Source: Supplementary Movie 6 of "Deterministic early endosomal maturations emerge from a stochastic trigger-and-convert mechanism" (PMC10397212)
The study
The authors film endosomes in cultured human cells and ask how very early endosomes, marked by APPL1, become early endosomes, marked by EEA1. EEA1 is a long protein that can attach to an endosome by its N-terminus or its C-terminus.

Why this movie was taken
To tell in living cells which end of EEA1 is attached. RPE1 cells (per the FLIM methods) express EEA1 with EGFP on its N-terminus and Rab5, an endosome protein, with mRFP. EGFP held close to Rab5-mRFP has a shorter fluorescence lifetime (FRET). Confocal lifetime imaging splits the EGFP signal into two components: short lifetime, read as N-terminally bound EEA1 (blue), and long lifetime, read as C-terminally bound EEA1 (green). Rab5-mRFP is grey. Single panel, zoomed into a peripheral region of one cell, no drug treatment mentioned. The printed clock runs from 00:02 to 04:46, apparently min:s. The scale bar has no printed length; the related figure montage uses 2.5 µm.

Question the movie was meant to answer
When EEA1 signal appears on an endosome carrying Rab5, which form of attachment does it show, and how does this change over time?

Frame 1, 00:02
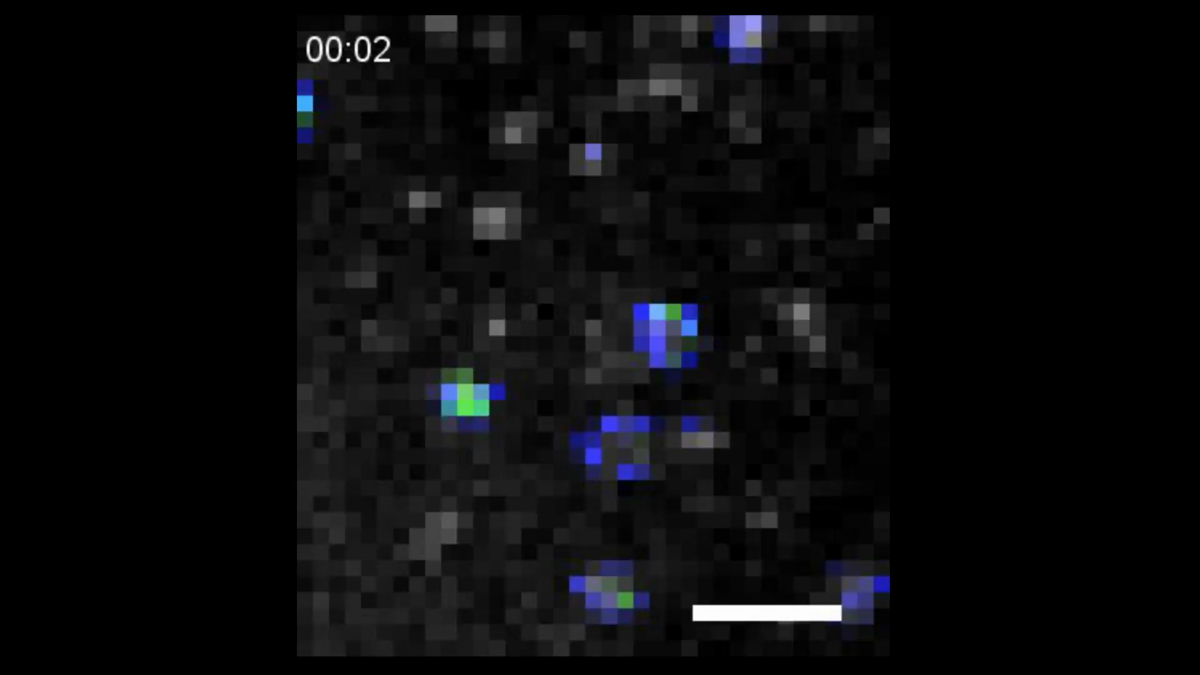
Endosomes at the cell periphery carry Rab5, the GTPase that recruits EEA1, a long coiled-coil dimer that tethers membranes for fusion. Other work shows that EEA1's N-terminal zinc finger binds active Rab5, while its C-terminus combines a FYVE domain, which recognises the lipid PI3P, with a second Rab5 site. N-terminal attachment should therefore need Rab5 alone, whereas stable C-terminal attachment also needs PI3P, which accumulates as APPL1 endosomes mature. The EGFP reports which end is docked: N-terminal binding holds it within nanometres of Rab5-mRFP and shortens its lifetime, while C-terminal binding lets the coil carry it out of FRET range. The movie can test which form arrives first.

The endosomes already sit in different states. Many Rab5 puncta have no detectable EEA1, and one small punctum shows only a speck of the N-terminal component. A larger, ring-like endosome near the centre is almost entirely N-terminal; its neighbour just above is mostly N-terminal with some C-terminal signal, and a compact endosome to their left is rich in C-terminal EEA1. These could be stages of one sequence, but a single frame cannot order them. With so few photons per pixel, single-pixel assignments are uncertain, and N-terminal EEA1 reaching across to Rab5 on another endosome could also shorten lifetime.

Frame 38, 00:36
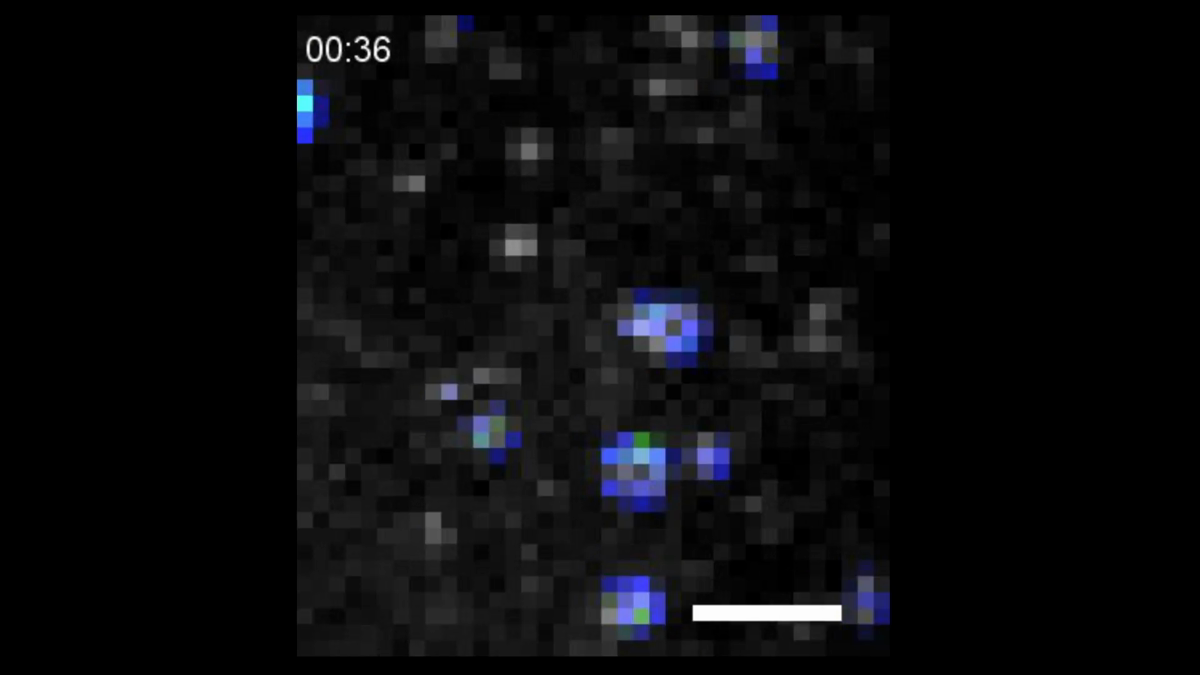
EEA1 is being recruited to a small Rab5 endosome beside the central ring-like one, and it arrives in the N-terminal form. The endosome carried Rab5 with at most a speck of EEA1 at the start; from about 00:18 N-terminal signal returns, strengthens and is still there at 00:36, with no C-terminal component. This fits active Rab5 capturing EEA1 before enough PI3P has built up for FYVE binding, though PI3P is not imaged here. EEA1 tethering to the adjacent endosome could also shorten the lifetime.

The ring-like endosome, nearly all N-terminal at first, gains more than half again as much Rab5, and its C-terminal share climbs to about a sixth, perhaps the start of a switch. The compact C-terminal-rich endosome does the opposite: it is mostly N-terminal by 00:18 and has lost about two-thirds of its EEA1 by 00:36, yet only about a quarter of its Rab5, so release of EEA1 is likelier than drift out of focus. A mixed endosome near the lower edge swings between almost no C-terminal share and nearly half, so a one-way sequence is not yet shown.

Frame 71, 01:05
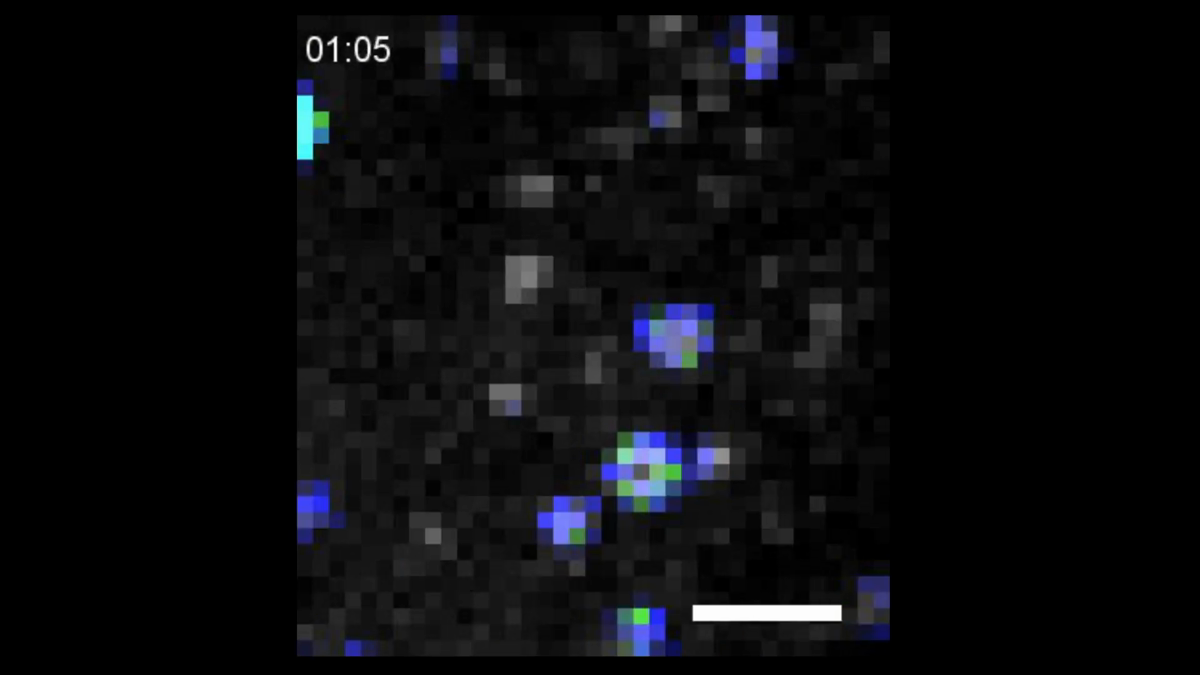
The ring-like endosome is taking on more C-terminally attached EEA1 while keeping its N-terminal pool, and its Rab5 grows by about another half. C-terminal signal roughly doubles between 00:36 and 01:05, with dips around 00:49 and 01:02. Other work shows that Rab5 helps activate VPS34, the kinase that makes PI3P, so a growing Rab5 domain could be raising PI3P and letting FYVE docking join N-terminal binding. The coat is still mostly N-terminal, so this is not yet a clean switch.

The small neighbour keeps only weak, fluctuating N-terminal signal and is almost Rab5-only at 00:44, so the recruitment I described earlier has not progressed.

The compact endosome stays mainly N-terminal. It parts from a Rab5 punctum that had come alongside, then reaches the ring-like endosome in one jump of about two-thirds of the scale bar between 00:57 and 00:59, fast enough to suggest a motor on a microtubule. It remains separate at 01:05, so proximity could reflect tethering or chance, and no fusion is seen. Several other Rab5 puncta still lack detectable EEA1, suggesting that Rab5 presence alone does not guarantee stable recruitment.

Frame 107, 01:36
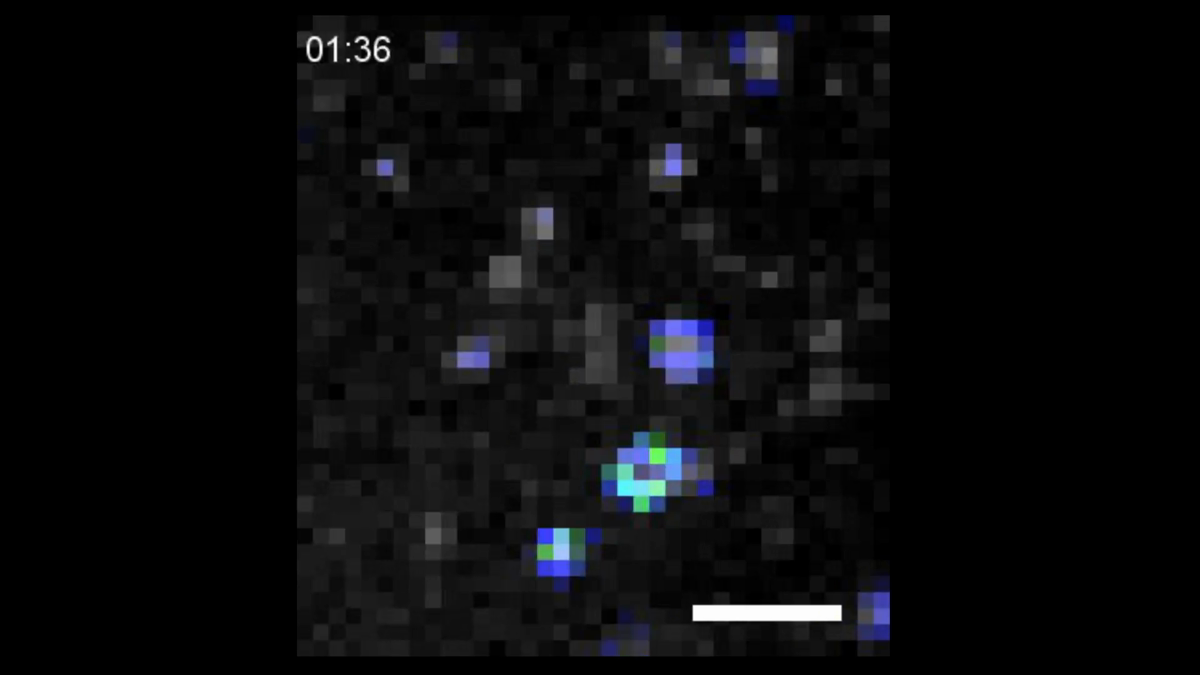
The ring-like endosome is converting further: after a dip at 01:10 its C-terminal EEA1 climbs to nearly double, reaching about two-fifths of the coat by 01:36, while N-terminal signal stays about level. The rise over many successive images is too steady to be flicker and probably reflects growing PI3P-dependent FYVE docking. Because the N-terminal pool does not shrink, C-terminal molecules are being added on top of it, either directly or through conversion balanced by new N-terminal arrivals.

The endosome above it stays about nine-tenths N-terminal, so the shift is not cell-wide. The compact endosome also regains C-terminal signal from about 01:12, to roughly half its coat at 01:25 and about a fifth afterwards. It stays near the ring-like one without fusing, as does the small, weakly N-terminal neighbour.

The mixed endosome near the lower edge loses most of its EEA1 and Rab5 together after about 01:18, and an EEA1-rich one at the left edge drops away at 01:25; both probably leave the focal plane or the field. A Rab5 punctum above the central endosomes goes from a trace of N-terminal signal to a clear spot by 01:31–01:36, supporting N-terminal-first recruitment.

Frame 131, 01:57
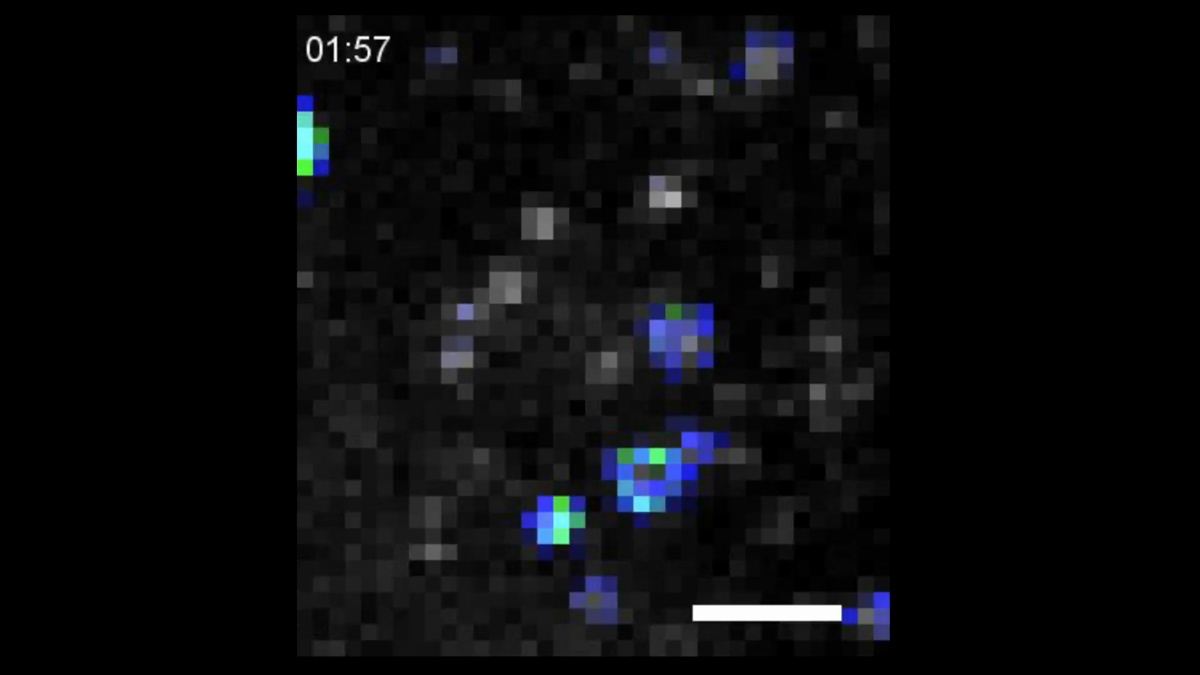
The ring-like endosome reaches its largest C-terminal share, approaching half the coat at 01:38–01:41, and then turns back. By 01:57 its C-terminal signal has fallen by about a third and its Rab5 by nearly half, while N-terminal signal has risen, so the C-terminal share is down to about a quarter. Fading out of focus would dim all three together, so fresh N-terminal arrivals with some C-terminal release fit better. The gradual conversion I described was steady, but it is not locked in. Its small Rab5 neighbour gains a strong N-terminal coat by 01:57, which fits either fresh recruitment or EEA1 reaching across as a tether.

The compact endosome now holds C-terminal EEA1 consistently, about a third of its coat, and stays close to the ring-like one without fusing. The endosome above remains mostly N-terminal.

The punctum I cited for N-terminal-first recruitment fades to nearly Rab5 alone by 01:57, so that binding was probably transient. The EEA1-rich, mixed endosome at the left edge, out of sight since about 01:25, returns from about 01:44, so its coat was built earlier and says nothing about recruitment order. The endosome near the lower edge, reduced to faint N-terminal specks, also begins to reappear from about 01:51.

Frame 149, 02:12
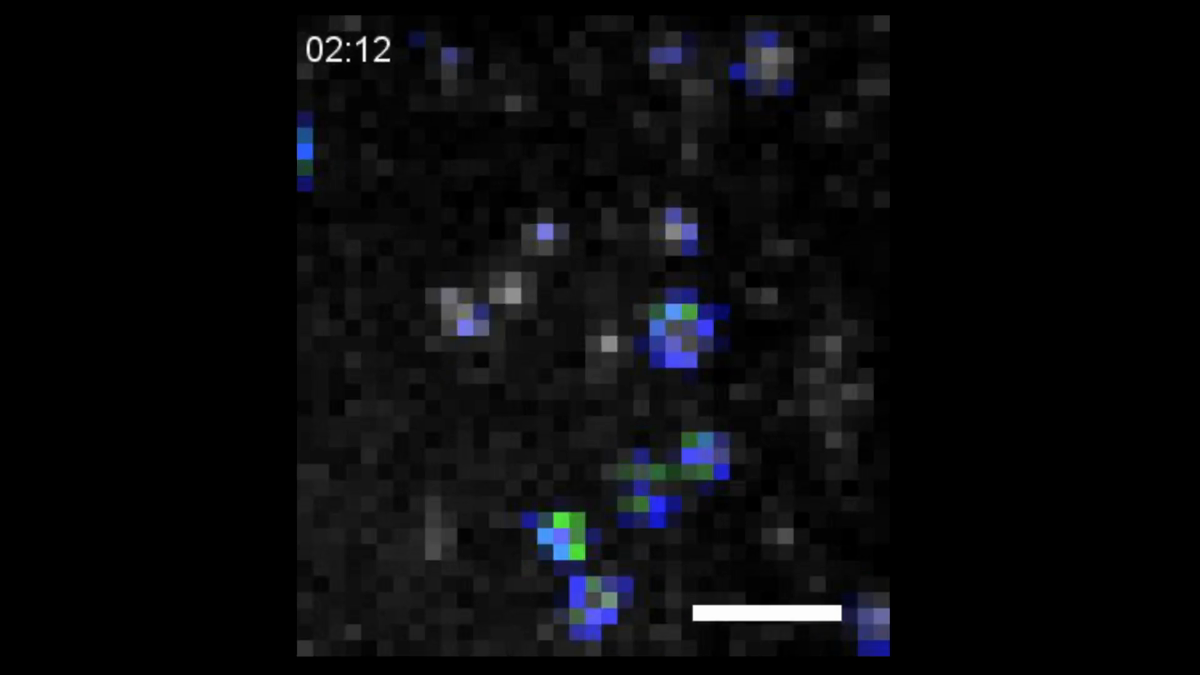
The ring-like endosome is losing its EEA1 coat. C-terminal signal falls first, by about two-thirds between 01:57 and 02:07, N-terminal signal follows, and Rab5 drops to about half by 02:12. Release of EEA1 as the Rab5 domain shrinks would explain this; movement out of focus may contribute, but would not remove one form before the other.

Its small neighbour, which carried only N-terminal EEA1 for well over a minute, now adds C-terminal signal from about 02:02 and keeps it as the ring-like endosome fades, so this is not just overlap. It is the clearest N-terminal-first order so far, probably FYVE docking following capture by Rab5. Faint signal still bridges the two, so transfer between them cannot be excluded.

The endosome below the compact one brightens, first purely N-terminal and then, from 02:04, with small C-terminal patches. It already carried a mixed coat in the first minute, and its Rab5 rises together with its EEA1, so this is re-recruitment or a return into focus, not first recruitment. It comes to lie against the compact, C-terminal-rich endosome; no fusion is seen.

The upper Rab5 punctum I called transient regains N-terminal signal from 01:59, so its EEA1 probably binds reversibly and repeatedly.

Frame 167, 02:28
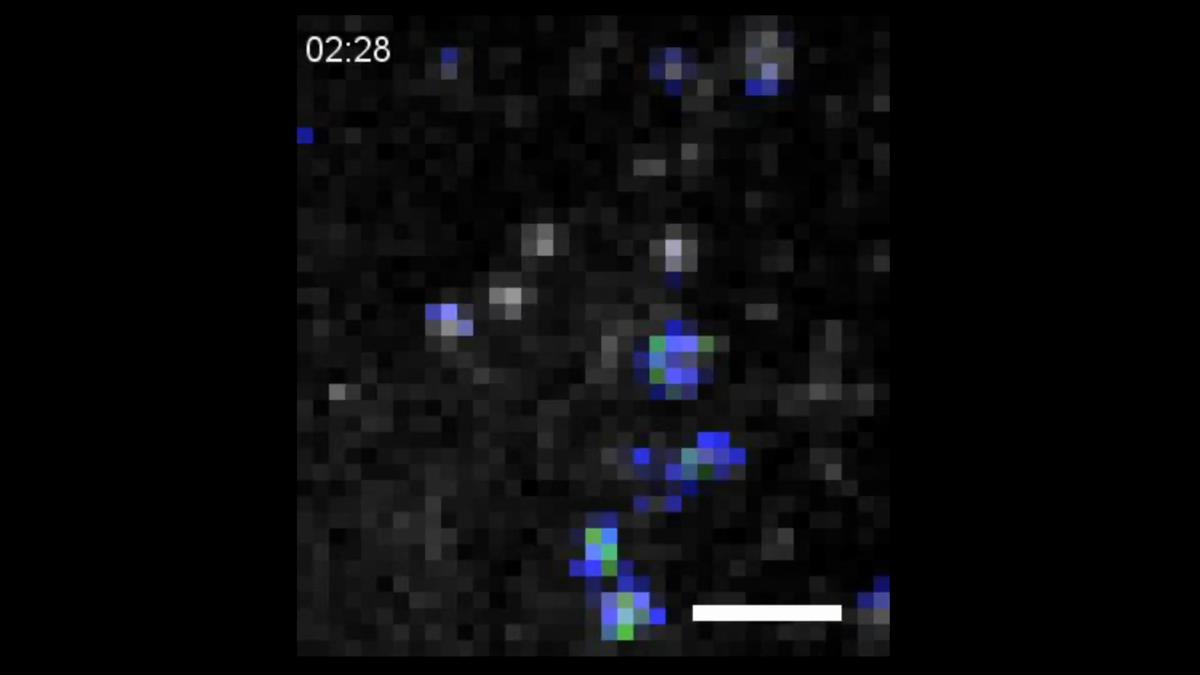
The endosome below the compact one is rebuilding a mixed EEA1 coat. C-terminal signal is clear at 02:20, recedes at 02:23–02:25 and returns at 02:28 within a persistent N-terminal pool. The N-terminal form led and the C-terminal form followed, as expected if Rab5 captures EEA1 before FYVE docking, but the endosome had been mixed before it dimmed, so this is recovery or return into focus rather than a first conversion.

This endosome and the compact, still mixed one shift in the same direction while the central endosomes hold their sideways position. N-terminal signal joins the pair at 02:28, so EEA1 may be tethering them, although a shared track or optical overlap would look similar; they remain separate.

The uppermost of the central endosomes, which I called mostly N-terminal, shows recurring C-terminal patches and approaches the upper Rab5 punctum by 02:28, while the small neighbour keeps its mixed coat. The ring-like endosome has lost all detectable C-terminal EEA1 by 02:20 and is left as sparse N-terminal specks with little Rab5, so a coat that was nearly half C-terminal has not been retained. The upper Rab5 punctum again loses nearly all its EEA1, consistent with reversible binding.

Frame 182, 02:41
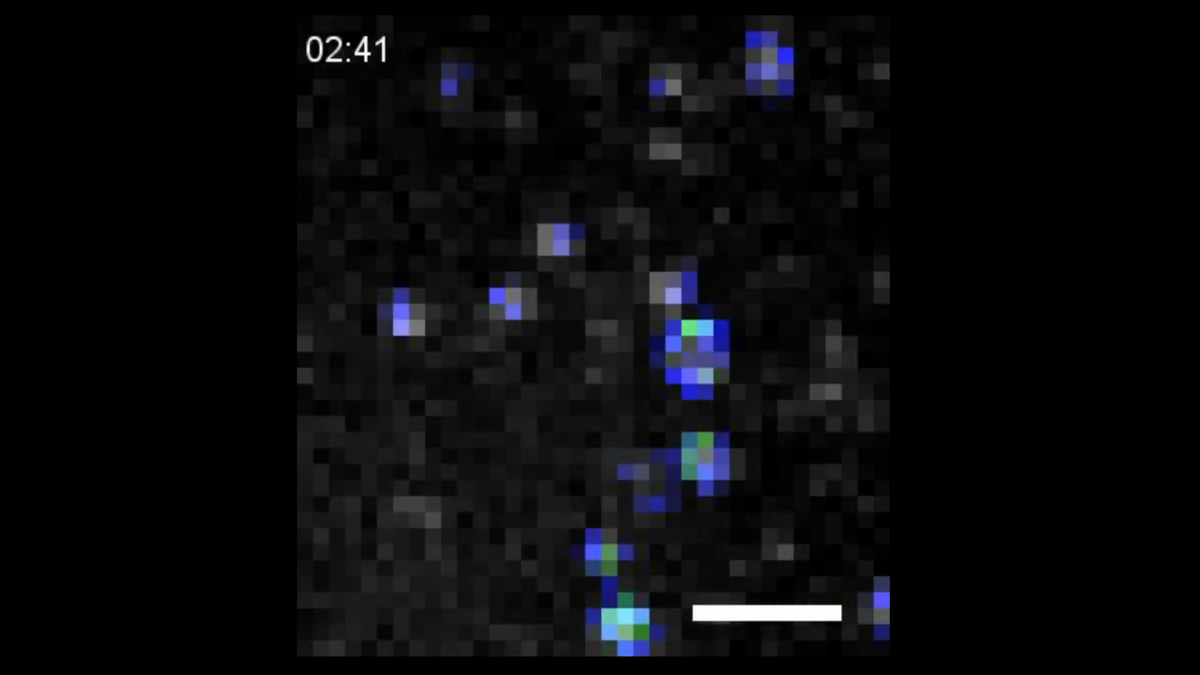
A small Rab5 endosome left of the centre captures EEA1 for the first time in any lasting way, and all of it is N-terminal. This punctum, the lower of two neighbours, has carried steady Rab5 with almost no EEA1 for nearly two and a half minutes; N-terminal signal appears at 02:30 and persists, though fluctuating, to 02:41. Its Rab5 does not rise at capture, so something other than Rab5 amount, such as Rab5 activation or clustering, probably sets the moment. Its upper neighbour gains weaker N-terminal signal from about 02:33, and a third beside them stays N-terminal as it moves away. The larger Rab5 endosome at the upper right simply keeps the N-terminal coat it has had from the start, with no C-terminal share.

The upper punctum with reversible binding moves to the uppermost central endosome and remains against it from about 02:33, with N-terminal signal near their contact. EEA1 may be tethering them, but no fusion is seen. Meanwhile the larger partner shows recurrent C-terminal patches from 02:33.

The lower pair stays together, but both members turn mostly N-terminal at 02:33. By 02:41 the lower one is about a third C-terminal, while the compact one is dimmer and mostly N-terminal. Such rapid reversals argue against reading each shift as maturation.

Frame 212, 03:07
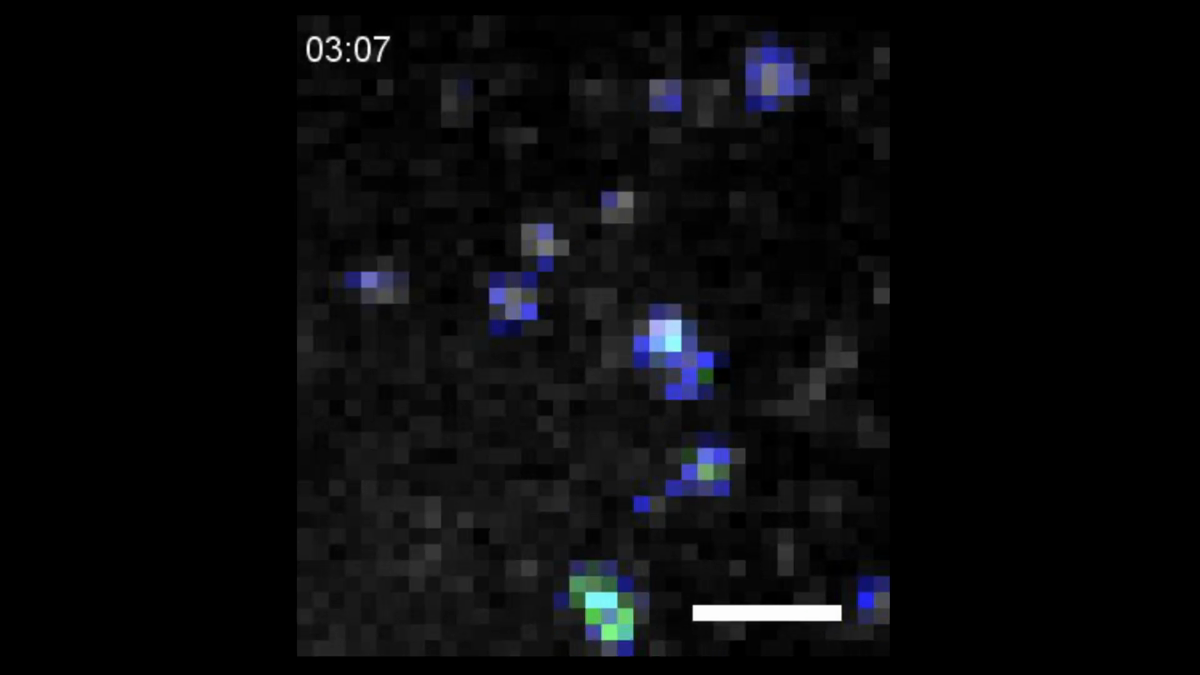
EEA1-bearing endosomes are drawing together in two places, as expected if EEA1 tethers are pulling membranes toward fusion. The upper Rab5 punctum, still beside the uppermost central endosome at 02:49, overlaps it from 02:54. By 03:07 the two share a continuous outline, with a bright concentration of Rab5 and both forms of EEA1 at the punctum's end. In the lower pair, the larger lower member carries a substantial C-terminal share, roughly a quarter to two-fifths of its coat, for most of the interval, while the dimmer compact one above is mostly N-terminal until 03:02. The gap between them closes and reopens before they form one elongated, C-terminal-rich body at 03:07. Fusion is possible in both cases, but tight docking or optical overlap would look the same.

The upper-right Rab5 endosome, as since the start, and the two neighbouring left puncta keep N-terminal EEA1 without a clear C-terminal share; the lower of these accumulates more. Capture by Rab5 can therefore last well beyond tens of seconds without visible conversion. The leftmost punctum nearly loses its EEA1 at 02:56 and regains it by 03:02, again suggesting reversible binding. The small central neighbour stays mixed, and the ring-like endosome beside it remains a few N-terminal specks.

